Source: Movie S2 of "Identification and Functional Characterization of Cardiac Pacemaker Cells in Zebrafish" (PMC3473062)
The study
The authors ask what the LIM/homeodomain transcription factor Isl1 does in the zebrafish heart. They film hearts of living embryos that lack functional Isl1 and of their siblings, and also study where isl1 is expressed in embryonic and adult hearts and the electrical behaviour of heart cells.

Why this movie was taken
It shows the heart of one isl1−/− embryo (isl1K88X line) at 2 days post fertilization; Movie S1 is the matching sibling recording. Single panel, greyscale high-speed video with no fluorescent marker described. Ventral view, anterior to the left. The embryo was mounted in 0.25% agarose with anaesthetic at 28.5°C. Recorded at 150 frames per second and played back at the same speed, so motion appears at natural speed; 395 frames would be about 2.6 s. No clock or scale bar is visible in the two frames supplied, and no structures are labelled in them. The paper describes an atrium and a ventricle at this stage.

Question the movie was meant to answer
How does the heart beat in an embryo without functional Isl1, in rate, rhythm and the sequence of chamber contraction?

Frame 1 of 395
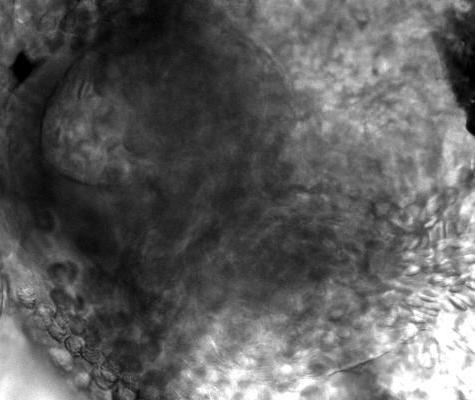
The heart of a two-day zebrafish embryo is a looped tube with a thin muscle wall and an endocardial lining. Blood enters from over the yolk through the venous inflow (sinus venosus), then passes through the atrium, atrioventricular canal and ventricle to the outflow tract. In wild-type embryos, pacemaker cells at the inflow fire spontaneously. The impulse spreads across the atrium, slows at the canal, then activates the ventricle, so each atrial squeeze fills the ventricle before it contracts. Here the K88X stop codon removes functional Isl1, a factor linked in other vertebrates to cardiac progenitors and pacemaker tissue. The recording tests whether beats still start at the inflow, regularly and in order.

The mutant has built a heart and made blood: a large, smoothly rounded chamber lies anteriorly, and many oval red cells crowd the posterior venous side, on the likely route into the heart. The anterior chamber is probably the ventricle, with the atrium between it and the inflow, but the chambers overlap and only motion will settle this. Isl1 loss has therefore not prevented gross heart formation. The individually resolved blood cells could mean slow or paused inflow, but one frame cannot give flow, contraction phase or rhythm.

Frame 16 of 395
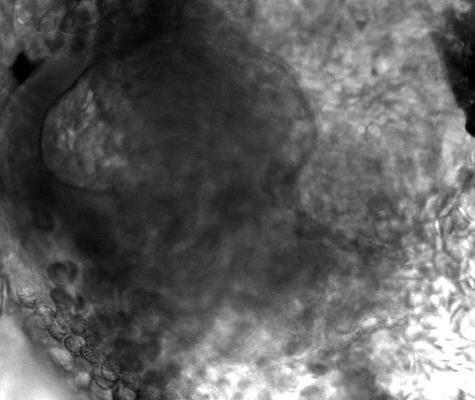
The mutant heart begins a beat at its venous end, as a wild-type pacemaker-driven beat would. For about the first 0.05 s the heart is relaxed and the inflow is open: red cells shift between frames in an aligned stream, probably entering, which weakens my earlier suggestion of paused inflow. Then, within about 0.05 s, the walls of the inflow and adjoining atrium draw together from both sides and the cells left outside lose their alignment, so contraction is probably closing off entry.

As this happens, the posterior wall of the anterior chamber bulges toward the inflow. That fits the ventricle filling with blood squeezed from the atrium, although the shortening atrium could also be pulling the wall. No clear ventricular contraction has followed yet. An impulse can therefore arise and trigger contraction at the venous end without functional Isl1, presumably through calcium entry into myocytes. Rate and rhythm need further beats.

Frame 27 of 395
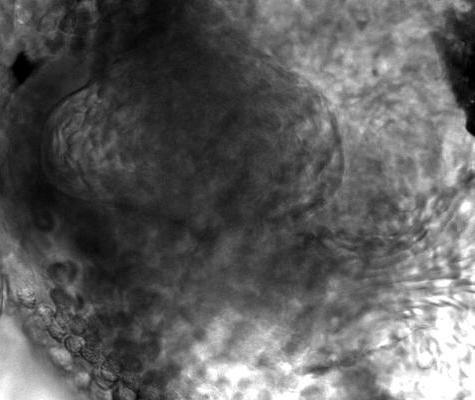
The mutant heart hands over from atrium to ventricle: the atrium finishes emptying and starts to refill, and the ventricle takes the first step of its own squeeze. Until about frame 22 the inflow stays drawn in, the posterior ventricular wall bulges toward it, smoothing out the notch beside the probable atrioventricular canal, and one flank swells. Red cells in the anterior lumen move with the expanding chamber and then come to rest by frame 22–23, so the ventricle has filled. From then the inflow walls move apart, and red cells beyond them line up and smear into streaks converging on the opening. The atrium is probably relaxing, as its myocytes clear calcium, and drawing venous blood in.

From frame 24 the resting cells inside the ventricle move together toward its anterior end and the flank turns inward, although the posterior wall still creeps outward. Blood advancing on an anterior wall that has not yet moved points to early ventricular contraction rather than a shift of the whole heart. It comes about 0.09 s after the inflow began to close. In wild-type hearts, slow conduction through the canal provides this pause, and something similar probably operates here without Isl1. Whether every atrial beat is followed by a ventricular one remains open.

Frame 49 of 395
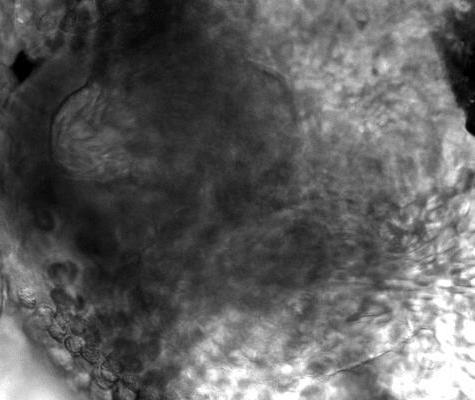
The mutant ventricle now contracts in full while the atrium refills, completing the venous-to-arterial sequence for this beat. Its posterior wall turns at about frame 29, roughly 0.12 s after the inflow began to close and a few hundredths of a second after its flank, and keeps moving inward through frame 49. The anterior end also draws in until about frame 40. Red cells in the anterior lumen meanwhile run toward that end, against the movement of its wall, so the ventricle is squeezing actively rather than being displaced by its swelling neighbour. Blood is presumably being driven into the outflow tract, though the exit itself is not seen.

Meanwhile the dark, probably blood-filled atrium broadens, and red cells still converge in streaks at the inflow. Relaxing atrial muscle probably admits this blood, and the shortening ventricle may help by pulling on the canal and freeing pericardial space.

This atrial beat is therefore followed by a ventricular one: without functional Isl1, excitation probably still crosses the canal with a useful delay, and both chambers contract. Rate and regularity need the next beat.

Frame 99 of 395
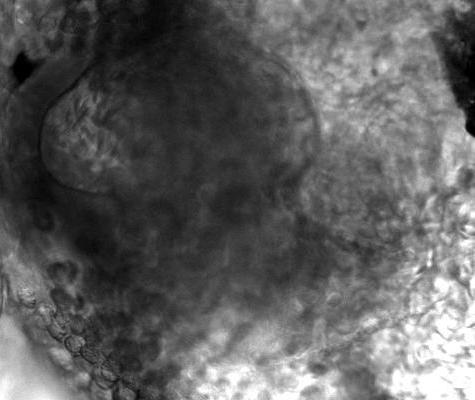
The mutant ventricle finishes its squeeze, relaxes and waits, and then the inflow starts a second beat. The ventricle keeps shrinking to about frame 64. Its posterior wall then springs outward by about frame 76, probably as its myocytes clear calcium and blood re-enters through the canal. This recoil recovers only about a quarter of that wall's travel, so most of the enlargement still awaits the atrial squeeze. Red cells at the inflow come almost to rest around frames 58–66, when the ventricle is smallest. As it relaxes they move inward again and keep a slow, steady entry until about frame 88, so blood probably passes through the relaxed atrium while both chambers change little.

From about frame 92 the inflow and adjoining atrium draw in again, starting at the venous end, and the posterior ventricular wall bulges toward them with the notch restored. This repeats the first beat's atrial contraction, so the next impulse again arises at the venous end.

The two onsets are 0.55 s apart, about 110 beats per minute. That is slow beside roughly 137 reported for wild-type embryos at 48 h (PMC13262856) and about 190 in this study's sibling recording, but one interval under anaesthetic cannot establish a slow rate or its regularity. Reduced pacemaker drive is one possible cause.

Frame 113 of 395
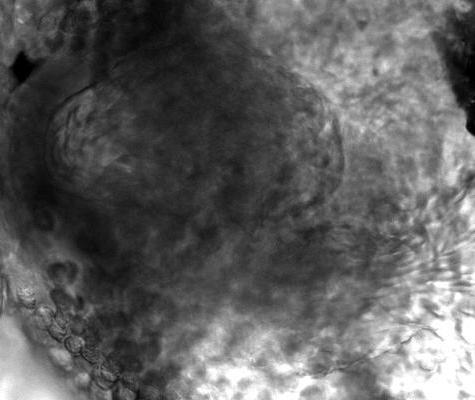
The second mutant beat repeats the first: the atrium empties into the ventricle, then relaxes and refills as the ventricle begins to squeeze. The posterior ventricular wall bulges quickly toward the inflow until about frame 104–106, then almost stops, and the notch near the canal flattens as before. Red cells in the anterior ventricular lumen come to rest at about the same time, so filling has probably neared its limit as the atrial squeeze ends. From about frame 105 the inflow walls separate, and red cells that had been disordered outside line up in streaks converging on the opening, probably drawn in as atrial myocytes relax.

From frame 106–107 the cells inside the ventricle run toward its anterior end and the flank turns inward; from about 109 the anterior wall draws in against that stream, while the posterior wall stays out and turns only around 111–112. Blood and wall moving in opposite directions fit early ventricular contraction better than the whole chamber shifting posteriorly. The delay from inflow onset is about 0.09 s, as in the first beat.

The inflow reopens about 0.55 s after its first reopening, matching the onset interval. The handover from atrium to ventricle looks reproducible without Isl1.

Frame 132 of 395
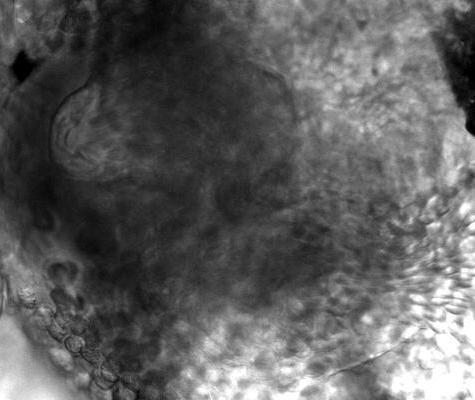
The mutant ventricle delivers the main part of its second squeeze while the atrium refills, so both atrial beats seen so far have been followed by a ventricular one. The posterior ventricular wall, which turned at about frame 112, is clearly retreating by 116 and still moving inward at 132. The anterior end moves much less, so the chamber shortens mainly toward that end, and red cells in its lumen keep running anteriorly, probably on the way to the outflow tract.

The posterior wall turned about 0.55 s after its first turn, matching the interval between inflow onsets. The atrioventricular delay is therefore similar in both beats, which suggests that canal conduction is stable without Isl1 and that the pace is set upstream, probably by inflow pacemaker cells.

Red cells streak toward the open inflow until about frame 123, then become more individually resolved though still aligned. Filling is probably slowing as the atrium fills and the pressure difference drawing blood in falls. Two beats cannot exclude later pauses.

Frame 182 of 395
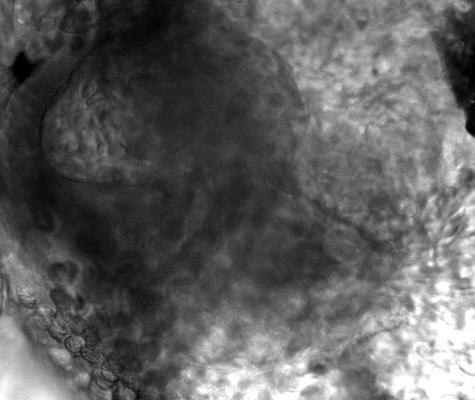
The mutant heart completes its second cycle and starts a third close to schedule. The ventricle goes on shrinking to about frame 146, then its posterior wall springs outward by about 157, probably because its myocytes have cleared calcium and blood re-enters through the canal. Red cells at the inflow nearly stop around frames 141–148, when the ventricle is smallest, and enter steadily again as it relaxes. Both chambers then change little until about 174, repeating the earlier diastolic rest, with venous blood still coming in.

From about frame 178 the walls of the inflow and adjoining atrium draw together, the cells outside streak and begin to lose their alignment, and the posterior ventricular wall bulges out by 182: a third atrial contraction, again starting at the venous end.

This onset follows the second by about 0.57 s, slightly longer than the first interval and about 105 beats per minute. Ventricular relaxation began 0.55 s after the earlier one. Over these two intervals the inflow pacemaker, presumably the source, fires fairly steadily without functional Isl1. The third ventricular response is still to come.

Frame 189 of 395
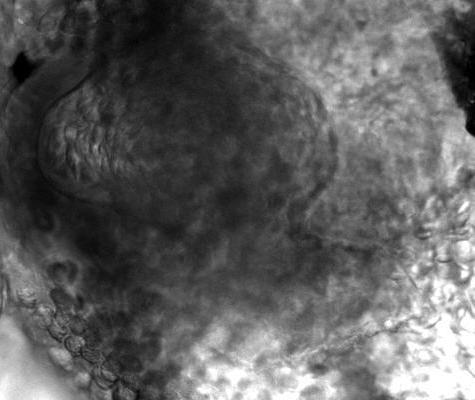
The third atrial squeeze is now loading the mutant ventricle. Over about 0.05 s the ventricle's posterior wall advances toward the inflow at a nearly steady pace, restoring the notch beside the probable canal, while one wall of the atrium and inflow is drawn inward. The anterior end stays almost in place and one flank moves outward, so the ventricle enlarges rather than merely being pulled along, which supports filling. The atrial myocytes are probably still shortening and pushing blood through the canal into relaxed ventricular muscle.

Red cells outside the inflow lose their streaked alignment mainly between frames 183 and 185, and then stay individually resolved with mixed orientations. Entry has probably stalled; a brief reflux cannot be excluded.

The ventricle shows no clear inward squeeze yet, so atrioventricular order is preserved so far in this third beat. Whether the impulse crosses the canal again is still unseen.

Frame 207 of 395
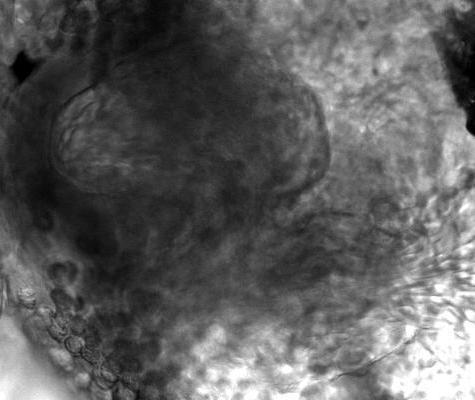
The third impulse has now reached the mutant ventricle, so all three atrial beats seen so far have been followed by a ventricular squeeze. Red cells resting in its anterior lumen start toward the anterior end at about frame 192–193, about 0.1 s after inflow onset, and one flank turns inward with them. The posterior wall advances until about frame 198, then retreats, with clear inward movement by 203–207. That turn is about 0.57 s after the second, matching the last inflow interval, so the atrioventricular delay is again similar. Conduction through the canal therefore looks reliably one-to-one without Isl1.

The atrium lets go at almost the same moment as the ventricle begins. Around frames 191–193 its inflow walls begin to separate, and red cells line up toward the opening, streaking strongly by 198–201, probably drawn in by relaxing muscle. The dark atrium broadens as the ventricle shrinks.

The anterior ventricular end moves inward from about 195, while the posterior wall is still advancing. Because blood inside runs the opposite way, toward that end, this is probably early contraction, with some displacement of the chamber possible as well. After about 205 it holds while the posterior wall retreats, so the chamber truly shortens.

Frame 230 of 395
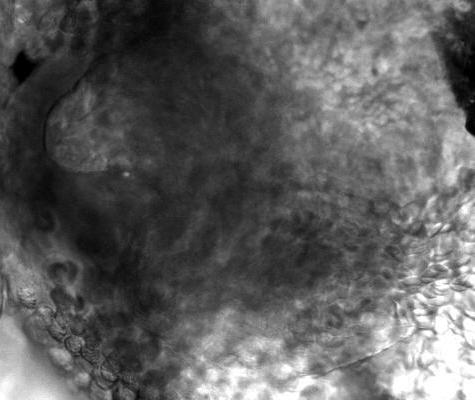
The mutant ventricle carries its third squeeze close to completion while the atrium finishes its rapid refilling. The posterior ventricular wall keeps retreating, fastest around frames 211–219 and more slowly by 230, as expected when myocytes approach full shortening. One flank near the anterior end also draws in. The anterior end itself holds until about 215, then drifts slightly outward, probably because the narrowing ventricle is shifting forward; the posterior retreat is much larger, so the chamber still shrinks. Blood is presumably leaving through the outflow tract, though ejection is not resolved.

Red cells stream toward the open inflow through about frame 222, then become individually resolved with mixed orientations by 226–230. Filling has probably slowed as the atrium approaches capacity. Fast inflow thus overlaps much of the ventricular squeeze, so ventricular shortening may help draw blood into the relaxed atrium.

Ventricular relaxation and a fourth atrial beat are not yet visible. The contraction pattern remains repeatable without Isl1, but this interval adds no new measure of rate.

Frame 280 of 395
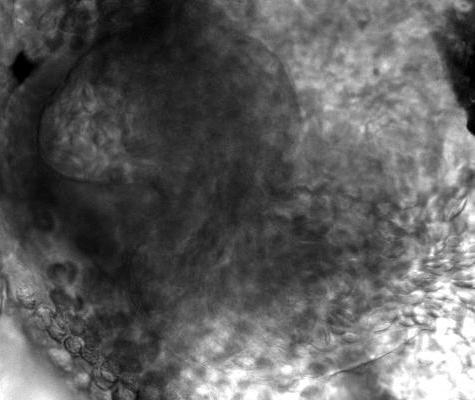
The mutant heart relaxes on time but then stays in diastole past the point where its fourth beat was due. The ventricle springs outward between about frames 234 and 249, roughly 0.57 s after the previous relaxation, and both chambers then change little. The previous intervals predict inflow closure around frames 260–264, yet no closure appears by 280. Red cells, nearly at rest when the ventricle was smallest, move in again as it relaxes and keep entering at a slow, gradually falling pace. Both ends of the ventricle creep outward meanwhile, as expected if venous blood passively fills the relaxed heart rather than an atrial squeeze starting.

This interval is therefore already at least about 0.68 s, against 0.55–0.57 s before, so steady pacemaker firing holds only for the first beats. Neither chamber contracts, which points upstream of the canal: inflow pacemaker cells probably reached threshold late or skipped, or their impulse failed to enter the atrium. A canal block would leave atrial beats unanswered. A brief delay and a true pause cannot yet be told apart.

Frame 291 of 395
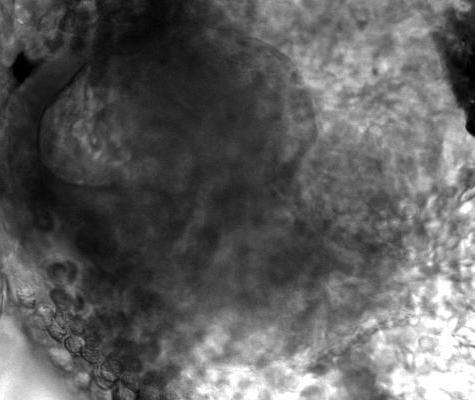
The mutant heart ends its prolonged rest with a fourth beat, which again starts at the venous end. Until about frame 285 the inflow stays open, with red cells aligned toward it and still slowly entering. By 287–291 its walls and the adjoining atrium draw together, the movement running along the wall from the venous end in about 0.02 s, and the cells outside streak briefly, then lose order. The streaks could be last entry or brief reflux. The posterior ventricular wall barely moves before 285, then bulges and regains its notch, probably as atrial blood enters.

This beat comes about 0.71 s after the third, against 0.55–0.57 s before, so rhythm here is irregular. Because the interval falls well short of two cycles, a single dropped impulse from an unchanged clock fits poorly. Pacemaker cells probably depolarised more slowly, perhaps because their currents are weak without Isl1, although anaesthetic or variable exit into the atrium could contribute. No ventricular response is clear yet.

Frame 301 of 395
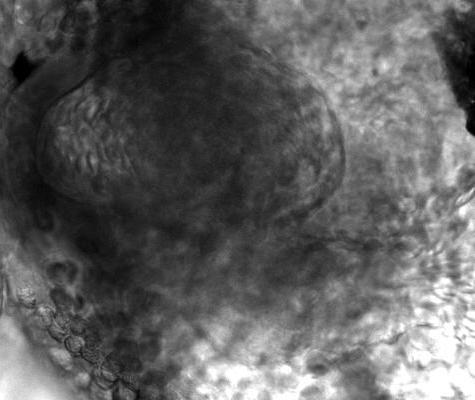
The fourth atrial squeeze fills the mutant ventricle and then ends, so the late beat unfolds like the earlier ones. The ventricle's posterior wall advances fast until about frame 296, then slows almost to a stop by 301. The anterior end holds and one flank moves outward until about 299, so the chamber truly enlarges. Inside its anterior end, packed oval red cells become sharply resolved, align in rows and come to rest by about 298, which supports blood entering the lumen and filling being complete, though part of the sharpening could be cells shifting into focus.

Outside the inflow, red cells stay disordered until about 299, then line up and streak toward the opening by 301. The atrial myocytes are probably relaxing and admitting venous blood. This reopening comes about 0.7 s after the third, confirming the long interval, yet atrial contraction lasts about as long as before. The irregularity therefore seems to affect when a beat starts more than how the atrium contracts.

The first sign of a ventricular answer follows: at frame 300–301 the rows inside the chamber begin moving together toward the anterior end, although its posterior wall has not yet turned.

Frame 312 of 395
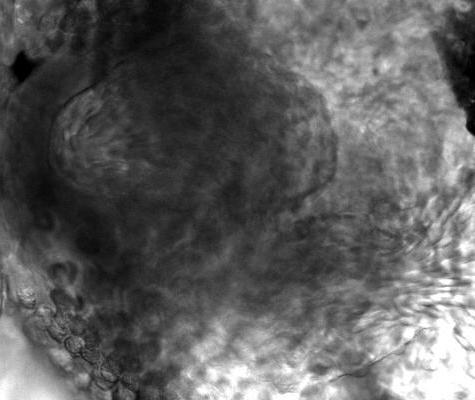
The mutant ventricle answers the late beat, so all four atrial beats seen so far have been followed by a ventricular squeeze. Red cells inside its anterior end lose their rows, run anteriorly and form curved streaks, so blood is being pushed through the lumen, perhaps toward the outflow tract. The anterior end moves inward from about 302–303, against that stream, and has nearly stopped by 310–312; this is more likely contraction than a shift of the whole chamber. The posterior wall edges outward until about frame 305, then retreats from 307–308, and with both ends and a posterior flank now drawn in, the chamber is clearly shrinking.

The posterior wall turns about 0.71 s after its third turn, matching the long atrial interval. The delay from inflow onset to this turn thus stays near 0.13 s, and to the first movement of blood near 0.1 s, which places the irregularity upstream of the canal, in pacemaker firing or its exit into the atrium, rather than in canal conduction.

Meanwhile the atrium broadens and red cells stream toward its widening inflow, probably as its muscle relaxes.

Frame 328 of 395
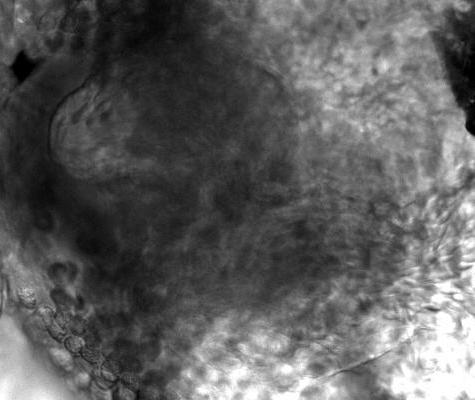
The mutant ventricle is in the main phase of its fourth squeeze while the atrium's rapid refilling tails off. Its posterior wall moves inward steadily from frame 312 to about 325 and has become faint but lies clearly further in by 328. The anterior end stays almost fixed, so the chamber shortens toward it. Red cells in that end run in fanned streaks until about 325, consistent with blood being driven through the lumen, probably toward the outflow tract. By 328 several appear as separate ovals, so local flow has probably slowed, though the exit itself is unseen.

At the inflow, long converging streaks shorten after about 317–320, and by 328 most cells are resolved, probably because the broadened atrium is nearly full. This slowing follows reopening by about 0.2 s, much as in the third beat. The late impulse has thus produced a normally sequenced contraction, supporting a disturbance of beat timing rather than of chamber mechanics. The next atrial onset will show whether the pace recovers.

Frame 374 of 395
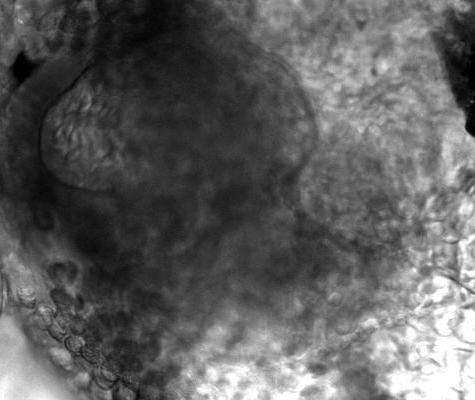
The mutant heart relaxes and starts a fifth beat, and its pace recovers. The ventricle is smallest at about frame 340, then its posterior wall springs outward by about 353, probably as myocytes clear calcium and blood re-enters. Red cells at the inflow nearly stop around frames 334–341 and enter again as the ventricle relaxes; both chambers then change little through 366 while this slow filling continues. From about 367 the inflow walls draw inward, the cells outside lose their alignment, and by 374 the posterior ventricular wall bulges with its notch restored: another atrial squeeze loading the ventricle.

This beat comes about 0.55 s after the fourth, so the four intervals run roughly 0.55, 0.57, 0.71 and 0.55 s. The delay was therefore a single lengthened diastole, which argues against steadily deepening anaesthetic depression. Without Isl1, inflow pacemaker cells probably fire near a set pace but are occasionally late, or their impulse exits late. The fifth ventricular response is not yet visible.

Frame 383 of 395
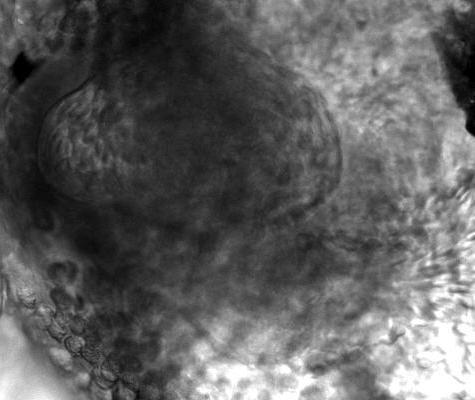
The fifth atrial squeeze fills the mutant ventricle and then gives way to refilling, so the beat after the delayed one follows the usual course. The posterior ventricular wall advances quickly until about frame 379 and has nearly stopped by 383, while the anterior end holds and a flank near it moves outward until about 381. The chamber therefore truly enlarges, and filling probably nears its limit as atrial myocytes finish shortening. Red cells inside its anterior end pass from streaks to separate ovals around 379–381, consistent with local flow stopping.

Outside the inflow, red cells stay resolved and disordered until about 380, begin to align by 381, and streak toward the opening by 383, probably drawn in by relaxing atrial muscle. This reopening follows the fourth by about 0.55 s, which confirms the recovered pace at a second phase of the cycle.

At frames 382–383 the cells inside the ventricle start to run toward its anterior end, the first sign that the fifth impulse has crossed the canal, about 0.1 s after inflow onset as before. The posterior wall has not yet turned; earlier delays predict that around frame 386–387.

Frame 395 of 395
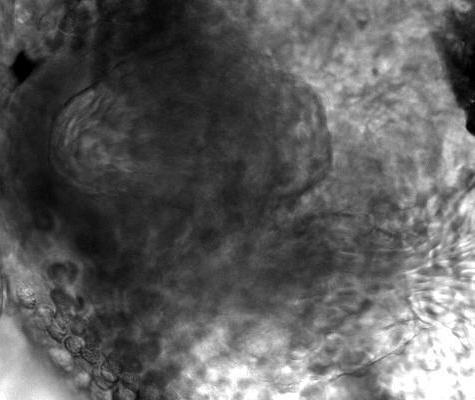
The fifth impulse crosses to the mutant ventricle on time, so every atrial beat in the movie is answered. The posterior ventricular wall creeps outward until about frame 387, turns, and moves clearly inward by 393–395. The anterior end moves inward first, from about 384, and has almost stopped by 391, while red cells inside it run toward that end and pass from separate ovals to curved, fanned streaks. Blood moving against the wall makes early contraction more likely than a shift of the whole chamber, and by 395 the chamber is plainly shorter. Meanwhile the inflow edges move apart and red cells keep streaming in as the atrium refills.

This turn comes about 0.55 s after the fourth. Five beats average roughly 100 per minute, with one late beat and intact one-to-one sequence; the sibling recording runs evenly at about 190 per minute. In this embryo, loss of Isl1 therefore probably impairs impulse generation or exit at the inflow, sparing canal conduction and contraction. One 2.6-s recording cannot show how often pauses recur.

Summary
The two-day heart pumps blood from the venous inflow through atrium and ventricle toward the outflow tract. Pacemaker cells at the inflow probably start each beat; delayed conduction through the atrioventricular canal lets the atrium fill the ventricle before it squeezes. This isl1−/− heart kept that order through five beats. The inflow and atrium began contracting at about 0.06, 0.61, 1.18, 1.90 and 2.44 s, each time from the venous end. The ventricle enlarged as it filled. Its blood then started toward the anterior end, and its flank turned inward, about 0.1 s after each atrial onset, at roughly 0.15, 0.70, 1.27, 1.99 and 2.54 s; the posterior wall turned last, at about 0.19, 0.74, 1.31, 2.03 and 2.57 s. The inflow reopened as the ventricle began to squeeze, and red cells streamed in while it shortened, nearly stopped when it was smallest, and entered slowly again as it relaxed and both chambers rested. The first two intervals were about 0.55 and 0.57 s; the third rest lasted longer, giving about 0.71 s, and the next interval returned to 0.55 s. Contraction after the late beat looked normal. The exit into the outflow tract was never seen.

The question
Largely answered for this embryo. The heart beats about 100 times per minute, from the atrium to the ventricle, with every atrial beat followed by a ventricular one. Atrial onsets fall near frames 10, 92, 178, 285 and 367; blood in the ventricle starts forward near 24, 106, 192, 299 and 382; its posterior wall turns near 29, 112, 198, 305 and 387. The sibling recording shows a much faster and even beat, about 190 per minute, with cycles of 0.31–0.33 s. The mutant is therefore slower, and it has one late beat: frames 260–284 show neither chamber contracting when the fourth was due. The atrioventricular delay did not change with that beat, which points to impulse generation, or its exit into the atrium, rather than canal block. Other work agrees: zebrafish isl1 mutants are reported to have slow hearts with pauses, and Isl1 is needed for pacemaker cells to differentiate at the venous pole (PMC13286355). One embryo of each genotype cannot show how large or how frequent these effects are.

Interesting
1. The long interval was about 1.3 normal cycles, not two. Pacemaker depolarisation may have slowed briefly, rather than one impulse failing to exit from an unchanged clock; variable exit delay also fits. Sure of the timing, unsure of the cause. Calcium or voltage imaging at the inflow, over minutes, would separate these.

2. Red cells streamed into the atrium during much of ventricular shortening (frames 117–123, 204–222, 312–325), nearly stopped when the ventricle was smallest (58–66, 141–148, 230–235, 334–341), and moved in again as it relaxed. The shrinking ventricle may help draw venous blood in, by pulling on the canal or freeing pericardial space, and the relaxing one may then take blood through the resting atrium. The timing is clear; suction is a guess. Cell tracking with the ventricle selectively silenced by optogenetics would test it.

3. The ventricle did not shorten everywhere at once. In all five beats luminal blood started toward the anterior end and one flank turned inward first, the anterior end followed about 0.02 s later, and the posterior wall turned last (for example frames 24, 27 and 29). The posterior wall may lag because atrial blood is still pressing on it, or because it is activated later. The order is repeatable; the cause is open, since displacement by the atrium could add to it. Optical mapping, combined with wall tracking against fixed landmarks, would distinguish them.

